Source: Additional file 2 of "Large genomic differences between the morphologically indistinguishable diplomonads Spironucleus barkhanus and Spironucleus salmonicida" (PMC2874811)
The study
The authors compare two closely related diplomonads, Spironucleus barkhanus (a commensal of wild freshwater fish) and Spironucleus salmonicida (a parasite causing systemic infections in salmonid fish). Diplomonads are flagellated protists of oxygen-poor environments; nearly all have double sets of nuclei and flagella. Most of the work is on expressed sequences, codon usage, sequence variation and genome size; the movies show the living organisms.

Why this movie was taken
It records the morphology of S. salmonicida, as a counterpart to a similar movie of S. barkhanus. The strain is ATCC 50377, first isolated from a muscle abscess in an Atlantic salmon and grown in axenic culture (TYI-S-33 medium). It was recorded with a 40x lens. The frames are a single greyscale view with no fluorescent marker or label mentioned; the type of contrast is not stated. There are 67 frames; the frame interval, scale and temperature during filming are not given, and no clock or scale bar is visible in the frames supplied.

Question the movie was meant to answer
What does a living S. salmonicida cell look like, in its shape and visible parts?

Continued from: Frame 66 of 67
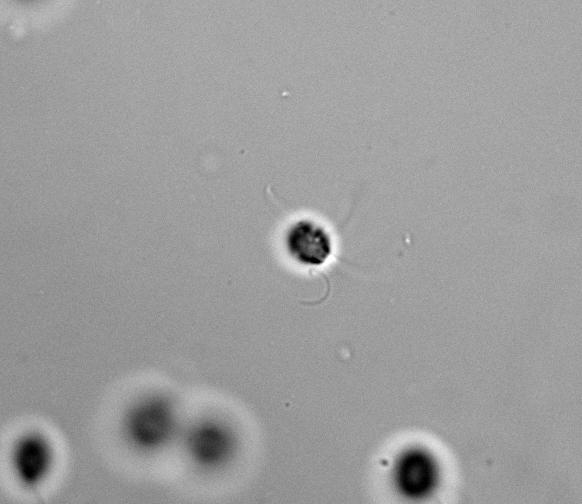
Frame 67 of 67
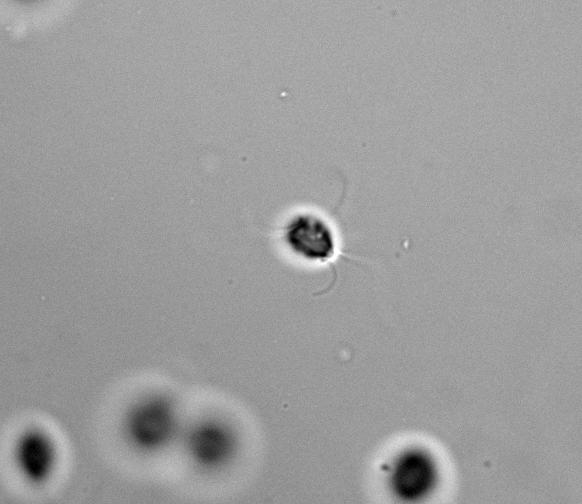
The first cell begins to roll back out of its near end-on view: its round outline becomes egg-shaped within one frame, narrowing to the bright tip. Recovery this quick supports foreshortening at frame 66 rather than rounding up, with the cytoskeleton probably keeping the taper throughout. The body shifts slightly against the nearby particles' drift, so beating probably contributes, although tilting alone could move the outline.

A straight strand now leaves the tail tip clearly, and a curved flagellum emerges just beside it, again fitting a recurrent pair without excluding a swept-back anterior flagellum. Another arcs from one flank, while a hooked flagellum near the broad end gives way to short, closely parallel filaments, as clustered anterior flagella might look. The full count of eight is still unresolved, and the granular interior still does not identify the two nuclei.

The cell beside the pair turns slightly, the round neighbour mostly drifts, and the pair stays fixed.

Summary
*Spironucleus salmonicida* swims by beating flagella on a tapered body. From other work, six arise near the anterior end and two recurrent flagella exit at the tail (PMC13341783), after running through the body (PMC4863580); dynein bends them, and ATP production needs no oxygen (PMC6397501). The frame interval is unknown, so times are frame numbers.

The first cell was pear-shaped at frame 1, and its flagella were visibly beating by frame 3. It mostly turned and drifted, its outline rounding at frames 10–13, 25–36 and 66. The taper returned within a few frames of each rounding, and began to within one frame at 66–67, so the cytoskeleton probably held it while tilting foreshortened the cell. A swimmer entered at frames 15–16 and swam steadily, blunt end first, passing the first cell around 27–29 and leaving before frame 40. A bright-centred cell first jerked back and forth beside a pair of cells, then swam slowly out of view by about frame 35. A round neighbour moved intermittently, outrunning particles, reversing by about half a body length by 49, and moving against the drift at 58–66. The pair crept only about a fifth of a body length while a nearby particle drifted more than one. Nothing was perturbed, so these differences arose under shared conditions.

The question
The movie answers partly. Living *S. salmonicida* is a pear- to spindle-shaped cell with a broad anterior end, a narrow tail, granular cytoplasm and long flexible flagella. Frames 1 and 40 show the taper best, and frames 18–25 establish that the blunt end leads. Frame 7 shows three flagella on one flank. Frames 18–20 show about six at once, with two at the tail by frame 20 and the rest around the flanks and broad end. Frames 49–66 again show flagella on opposite sides and, in two cells, two at the tail, clearest at 52–60. This supports duplicated anterior groups plus a recurrent pair, but swept-back anterior flagella confuse the count. All eight flagella at once, the two nuclei and the inclusions' identity remain unresolved. Without a scale, size cannot be given.

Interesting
1. The round neighbour repeatedly paused or backed up while its flagella curled, then advanced (frames 23–31, 44–49). This may be a two-phase stroke or a switch between swimming and turning. Confidence is moderate for intermittent movement and low for mechanism. High-speed, three-dimensional tracking with labelled axonemes could test it.

2. Seen round, the neighbour is about one-sixth wider than the first cell, and from the side (frames 7–9 and 28–34) it is lemon-shaped, with short points at one or both ends and no drawn-out tail. It could be approaching division, stressed, or an ordinary larger cell seen obliquely. Confidence is moderate for the shape and low for its cause. Time-lapse of single cells with DNA and tubulin stains would distinguish these.

3. The pair kept the same spacing and almost the same place while particles drifted past, and no flagellum could be assigned to either. The cells may be attached, resting, dead or recently divided. In the authors' lower-magnification movie of this species, several cells likewise keep their place while others swim. Confidence is high that they barely moved and low about why. Refocusing on them, applying gentle flow, using a viability dye and following them longer would help.

